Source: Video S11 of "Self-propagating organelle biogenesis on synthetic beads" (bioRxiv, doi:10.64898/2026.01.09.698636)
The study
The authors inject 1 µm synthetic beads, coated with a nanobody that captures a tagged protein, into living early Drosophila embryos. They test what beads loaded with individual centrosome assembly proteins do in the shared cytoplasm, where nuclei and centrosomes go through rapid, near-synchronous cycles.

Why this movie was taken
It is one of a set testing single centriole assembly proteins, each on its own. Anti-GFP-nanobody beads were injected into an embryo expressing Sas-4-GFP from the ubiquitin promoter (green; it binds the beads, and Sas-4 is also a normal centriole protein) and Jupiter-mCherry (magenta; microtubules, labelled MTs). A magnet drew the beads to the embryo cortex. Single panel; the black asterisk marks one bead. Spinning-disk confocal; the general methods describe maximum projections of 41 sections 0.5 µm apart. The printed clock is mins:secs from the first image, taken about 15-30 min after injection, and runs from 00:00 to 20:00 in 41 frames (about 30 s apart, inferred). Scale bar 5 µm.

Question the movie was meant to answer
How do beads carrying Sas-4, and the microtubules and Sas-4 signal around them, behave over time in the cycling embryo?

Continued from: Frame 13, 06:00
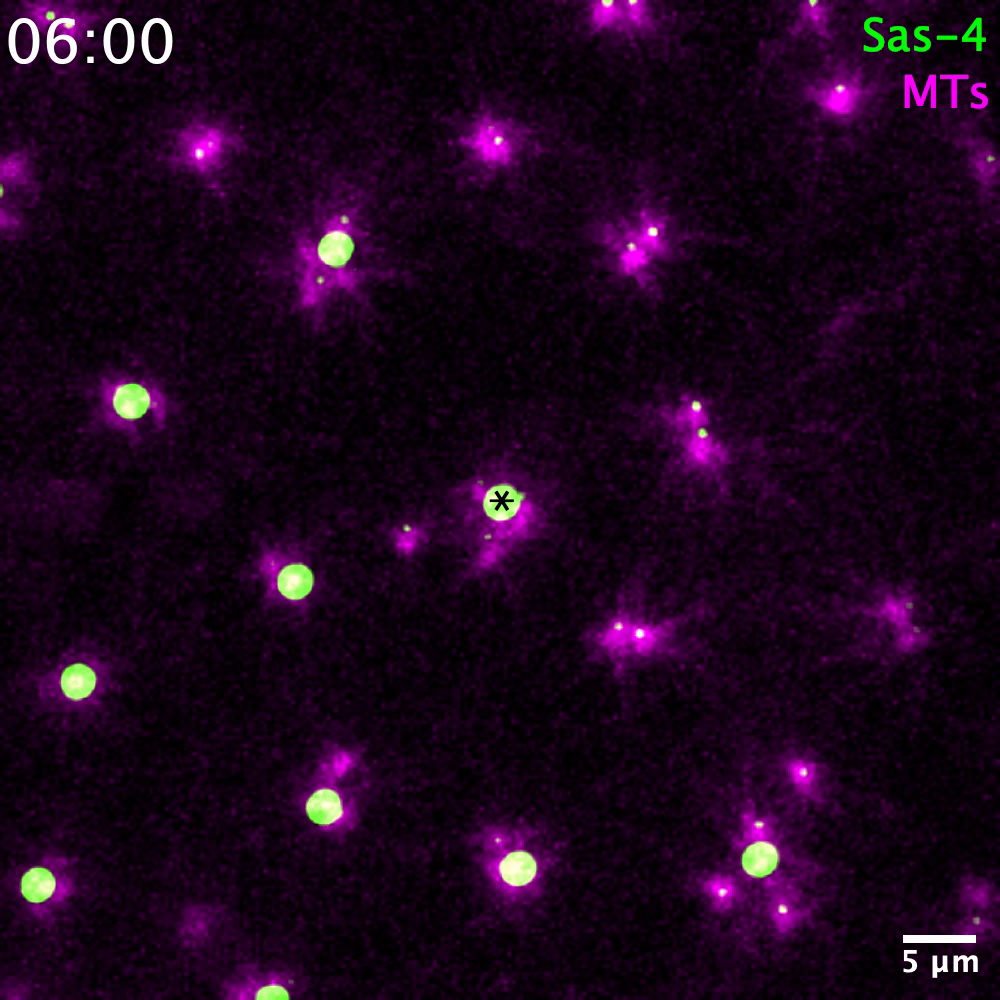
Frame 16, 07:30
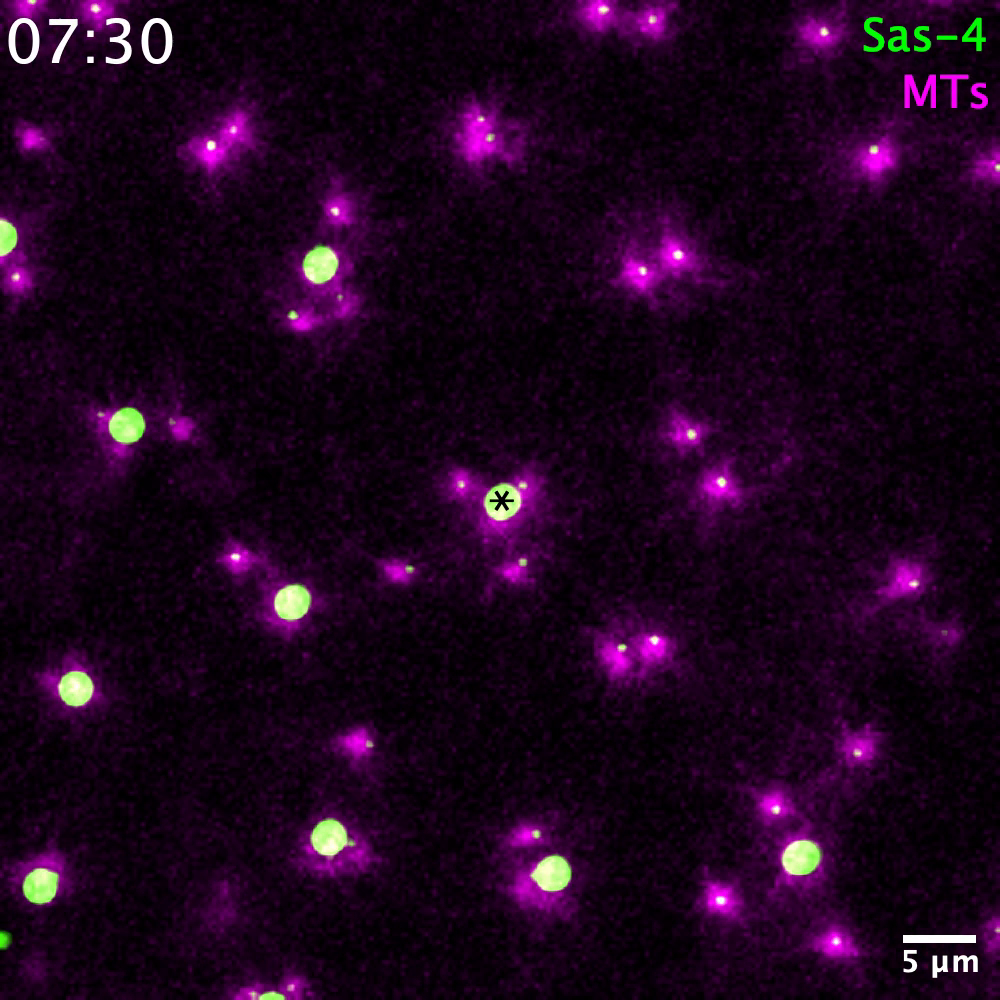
The Sas-4 beads continue to give off small Sas-4 dots, and much of the microtubule signal leaves with them. The asterisked bead's halo resolves into separate foci: four nearby dots, each with its own microtubules, now lie about 2-8 µm from the bead. Around the bead with the largest array, all four dots move to about 4-9 µm away, leaving a smaller, compact halo that is still stronger than on a bead without satellites. This strengthens the view that much of such halos came from attached centriole-like organisers, but the bead itself, or organisers still hidden on it, seems to keep some activity. The dots probably formed on or near the beads, but captured embryo centrioles cannot be excluded.

Release is staggered: a bead that lacked clear satellites at 06:00 now has one on each side, so its compact halo may have hidden them. Two other beads still show none.

Meanwhile, the free centrosome pairs keep separating, from about 1.6-1.9 to 2.3-3.9 µm, and two more asters resolve into pairs, as expected in interphase. No spindle forms.

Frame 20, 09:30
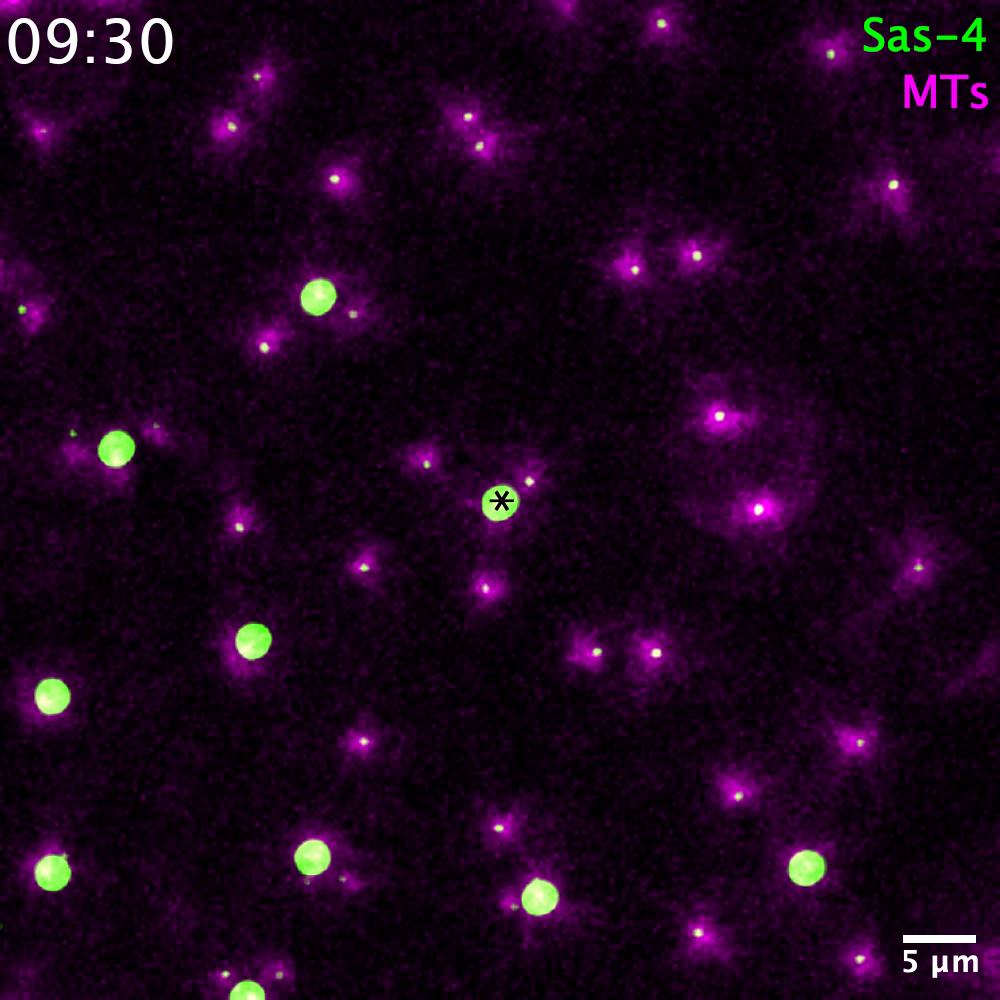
The embryo is probably leaving interphase and preparing for the next mitosis. The two centrosomes of one pair have moved from about 4 to 7 µm apart, and by 09:30 their asters brighten as a rounded microtubule haze about 9 µm wide appears around them. This probably outlines a nucleus, either through perinuclear microtubules or through the marker starting to enter it; no spindle has formed. Faint arcs at the field edges hint that neighbouring nuclei are doing the same.

Most free and bead-derived asters instead become dimmer and more compact, perhaps because rising Cdk1 activity limits microtubule length, though bleaching could contribute. Free pairs still separate, several now about 4 µm apart.

The asterisked bead's four satellites drift to about 2.5-10 µm away, leaving almost no halo despite abundant Sas-4. It loses more than a bead without satellites does, which fits released centriole-like organisers carrying much of its activity, but the general dimming must also contribute. Release continues unevenly: a bead without clear satellites at 07:30 now shows a small Sas-4 bud at its edge. No satellite visibly splits, so duplication remains untested.

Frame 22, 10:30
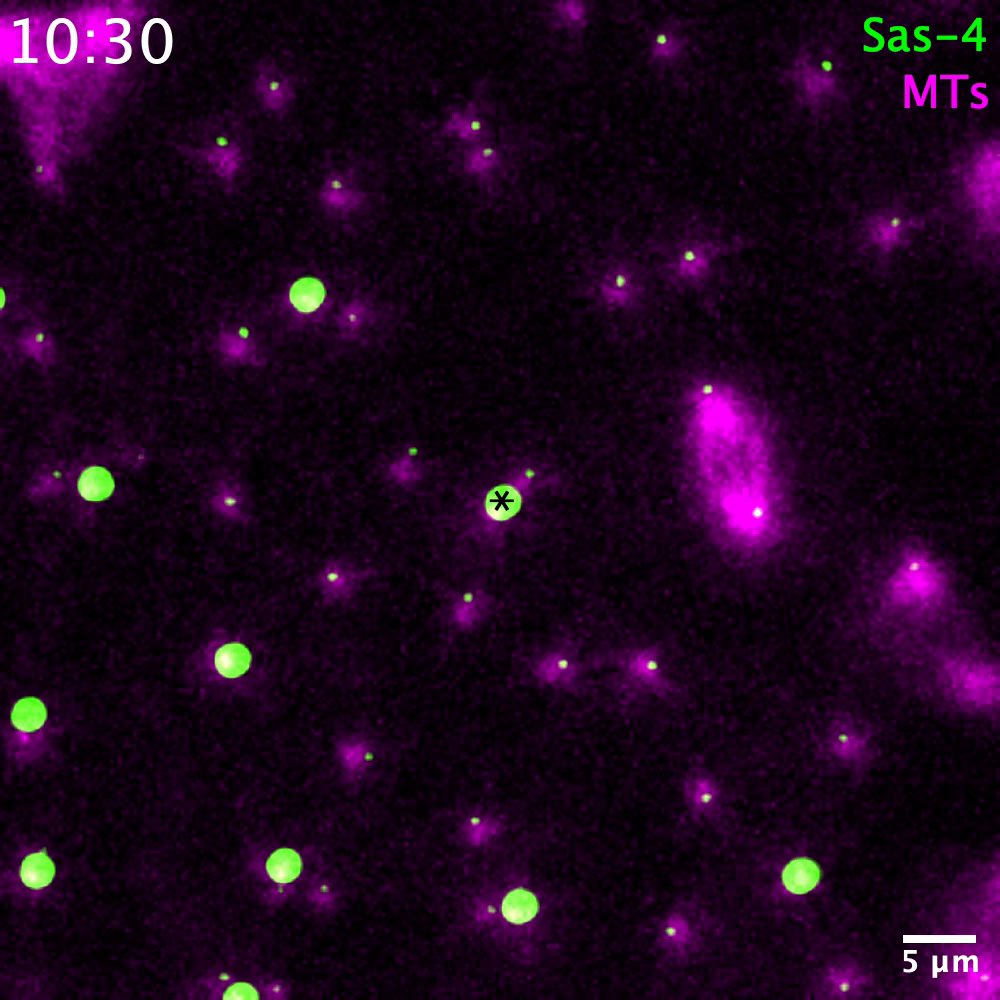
The embryo has entered its next mitosis, about 10 minutes after the last. At 10:00 the nuclear haze narrows as its two asters brighten sharply; by 10:30 microtubules bridge them in an early spindle, its Sas-4-marked poles now about 9 rather than 7 µm apart. The 09:30 haze was therefore probably a prophase nucleus, now broken down. Neighbours at the field edge build up too, and one aster that seemed isolated now joins such a spindle.

Free centrosomes and Sas-4 beads do not share this burst, and most stay weak or dim further. Chromosomes probably make the difference: in other systems, chromatin-derived Ran-GTP promotes spindle microtubules. Shared mitotic timing is clearly not enough.

The asterisked bead's nearest satellite stays about 2.7 µm away while the others drift to roughly 7-12.5 µm, leaving little halo. One free pair spreads from about 4 to 6 µm; another stays near 2 µm. I see no convincing new release or satellite duplication. Many Sas-4 dots again sit on the same side of their microtubules, so cytoplasmic movement probably resumed.

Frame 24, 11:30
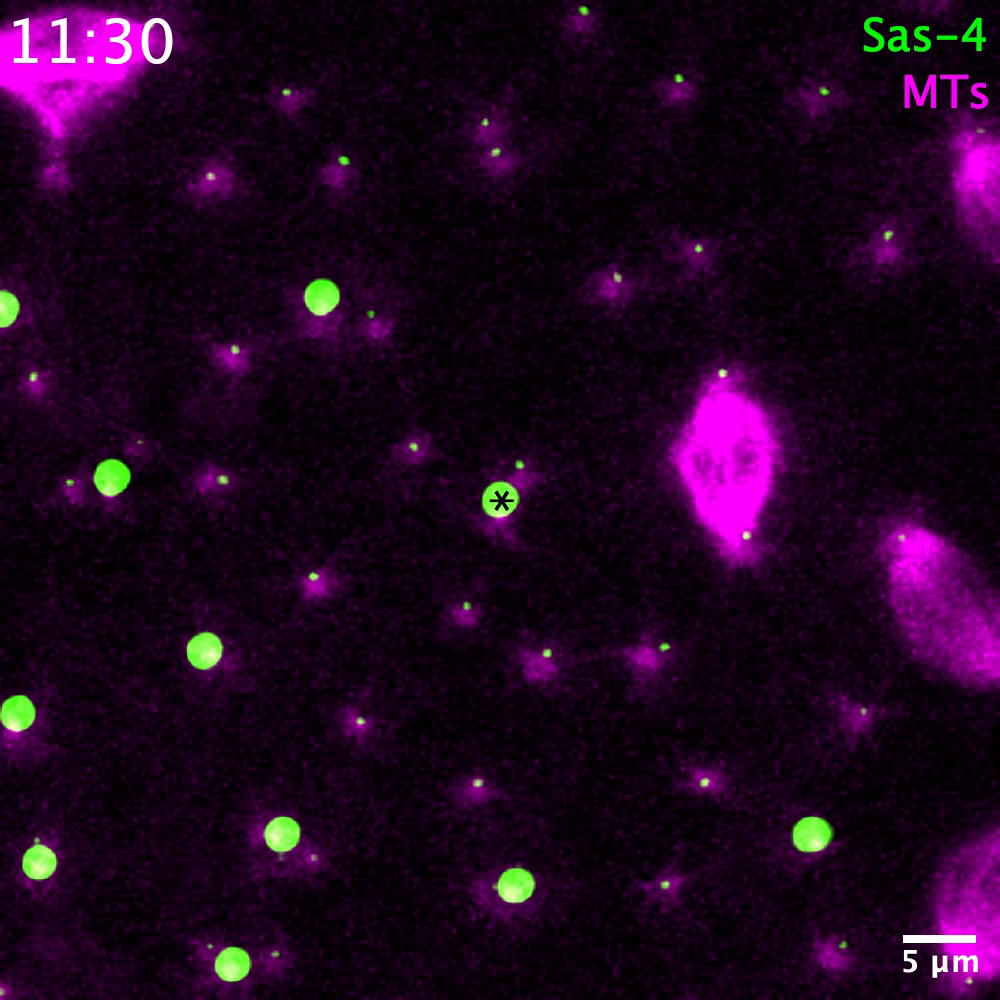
The embryo moves from early spindle assembly into prometaphase or metaphase. The central spindle fills from two bright poles into a dense, tapered body, its Sas-4-marked poles going from about 9 to 10 to 11.3 µm apart, while small dark patches at mid-spindle probably mark unlabelled chromosomes. Its nearest neighbour lags, with bright poles and only a hazy interior, so mitosis seems nearly, not perfectly, synchronous, though depth could exaggerate the difference.

The Sas-4 beads and free centrosomes again fail to join this build-up, reinforcing the need for nearby chromosomes. The asterisked bead's nearest satellite stays about 2.7 µm away and two others remain near 7-7.5 µm, so they neither return nor disperse much. No satellite clearly splits and no new release is convincing.

One free centrosome pair still widens from about 6 to 8 µm, with perhaps a faint microtubule strand between its asters, but forms no spindle. Its separation thus needs no visible spindle; microtubule pushing or cytoplasmic flow could drive it.

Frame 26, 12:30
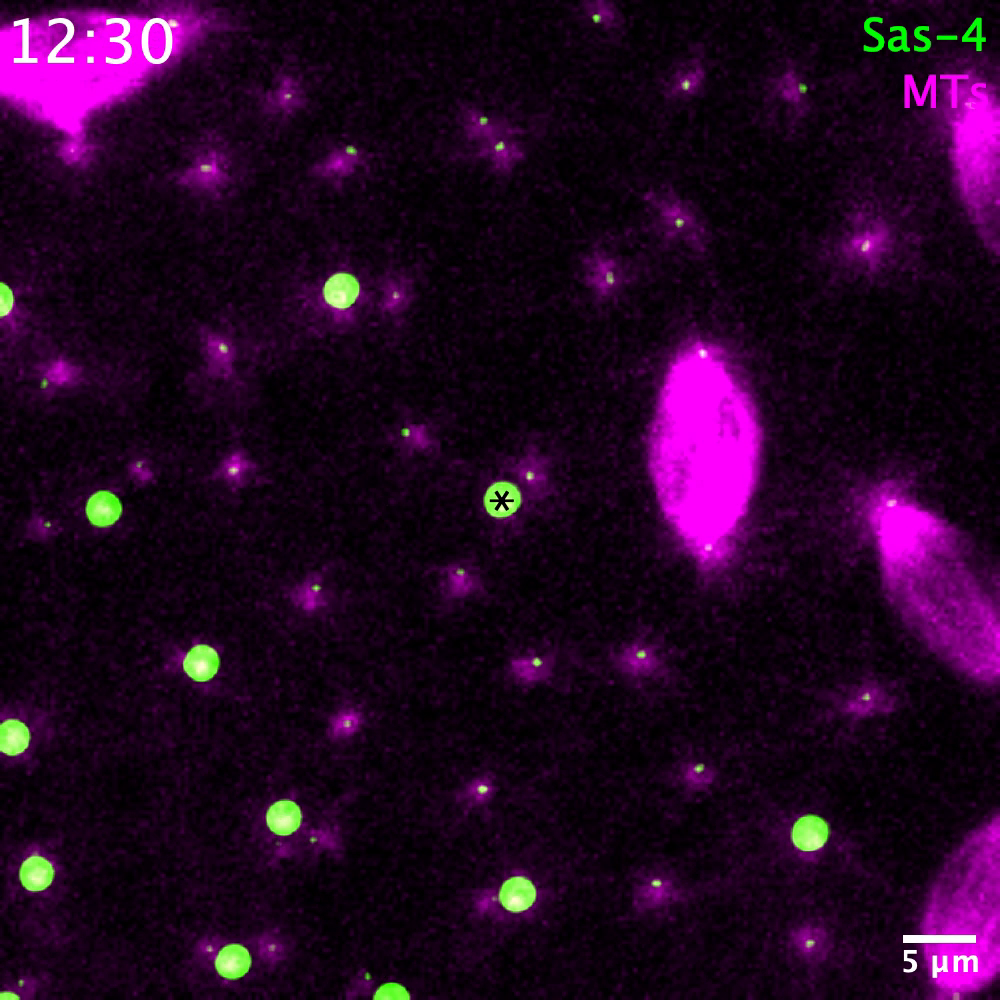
The embryo's central spindle is still maturing, probably through prometaphase toward metaphase. Its Sas-4-marked poles move steadily from about 11.3 to 13.3 µm apart, and its microtubule body lengthens while keeping its width. The dark mid-spindle patches become narrow slits by 12:00, then largely fill in, probably as bundles thicken around aligning chromosomes. There is no central gap or polar separation, so anaphase is not evident. The neighbouring spindle also lengthens but remains denser at its visible pole, still apparently lagging.

The Sas-4 beads still build no spindle. The asterisked bead loses most of its remaining patch while its nearest satellite, about 2.5 µm away, keeps its own microtubules, again placing activity with the satellite. Another satellite drifts back from about 7.5 to 5.7 µm, so dispersal is not one-way.

The widening free pair stalls near 8 µm, then closes to about 7 µm, which favours flow over sustained pushing. One free aster transiently extends fibres, but I see no convincing duplication.

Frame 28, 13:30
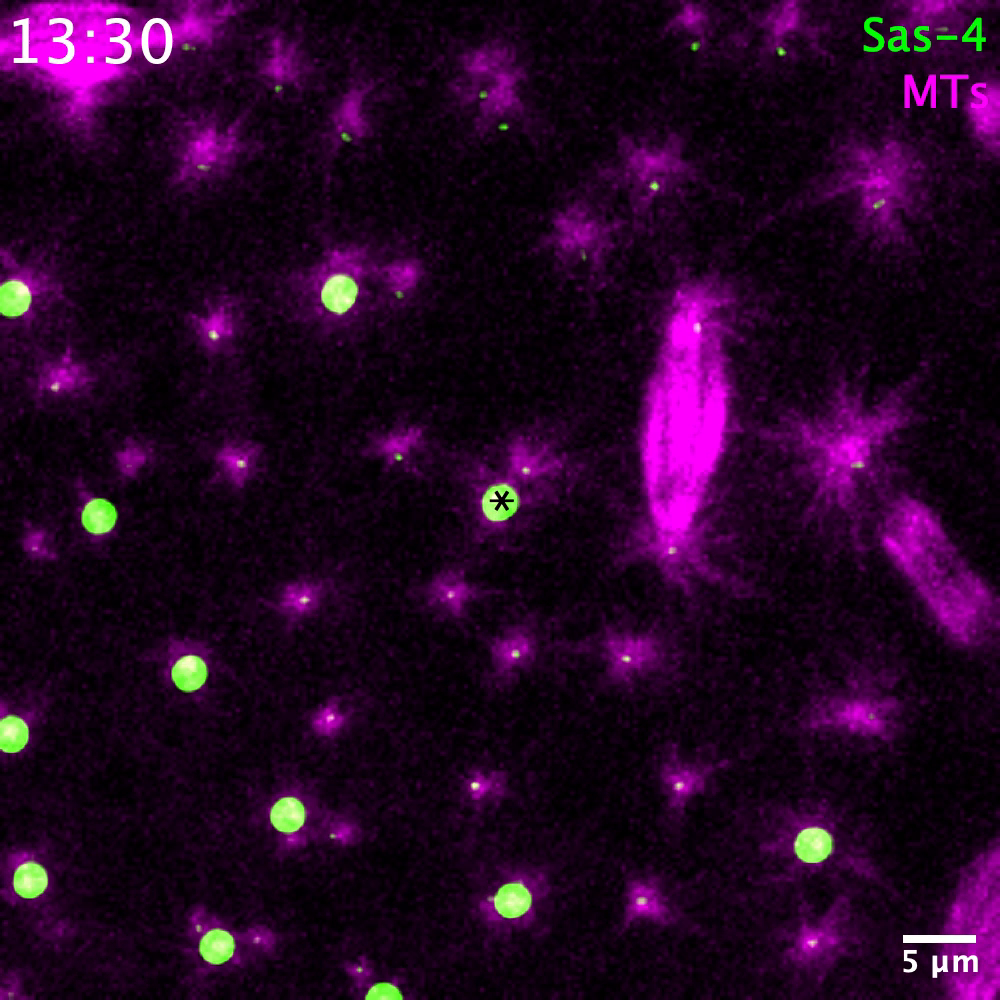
The embryo is leaving mitosis again, about 10.5 minutes after the previous exit. The central spindle has probably entered anaphase: its Sas-4-marked poles separate faster, from about 13.4 to 13.9 to 15.4 µm, while its body narrows and resolves into lengthwise bundles. Its neighbour is further along; between 13:00 and 13:30 its polar aster detaches from the central microtubules and extends long fibres, as in telophase. The 12:30 view of this neighbour as lagging therefore no longer holds.

Free centrosomes respond too, with larger asters and longer fibres, strongest near the spindles and weaker among the distant beads. This repeats the earlier release, consistent with Cdk1 activity falling, perhaps sooner near nuclei. Several Sas-4 signals are short bars in different directions, favouring centriole pairs over shared motion blur, but none has split.

Beside the asterisked bead, the satellite, about 2.8 µm away, broadens its aster while the bead gains only faint haze. A few other beads gain weak halos or fibres. No new release is convincing.

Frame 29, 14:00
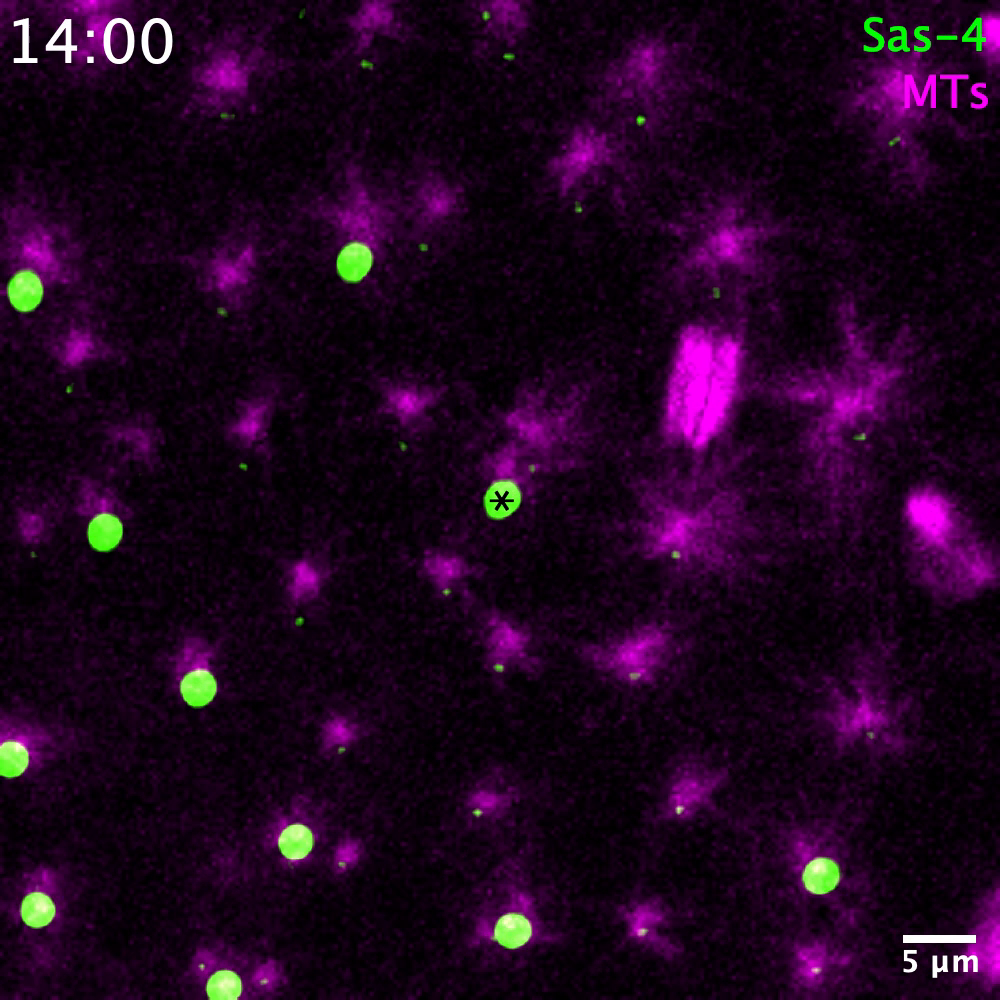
The embryo has moved rapidly into late anaphase or telophase. The central spindle's dense microtubules, which reached almost pole to pole at 13:30, have shortened to a block about 8.5 µm long, separated from both polar asters, and its Sas-4-marked poles have moved from about 15.4 to 18 µm apart. The gaps between block and asters probably hold segregated chromosomes. The neighbour's central microtubules shorten and condense toward one bright end, so it still seems slightly ahead.

Some distant Sas-4 beads that were nearly bare begin to gain microtubules, again matching mitotic exit, while most beads that had brightened by 13:30 change little. Beside the asterisked bead, the satellite (about 3 µm away) has a wider aster, while a separate patch lies where the shared offset would place the bead's own microtubules. The bead therefore regains some activity, though a hidden centriole could supply it.

As at 03:30, beads and free dots spread apart along one axis and most microtubules lie to the same side of Sas-4, favouring cytoplasmic movement between exposures over aster detachment. No centriole clearly splits.

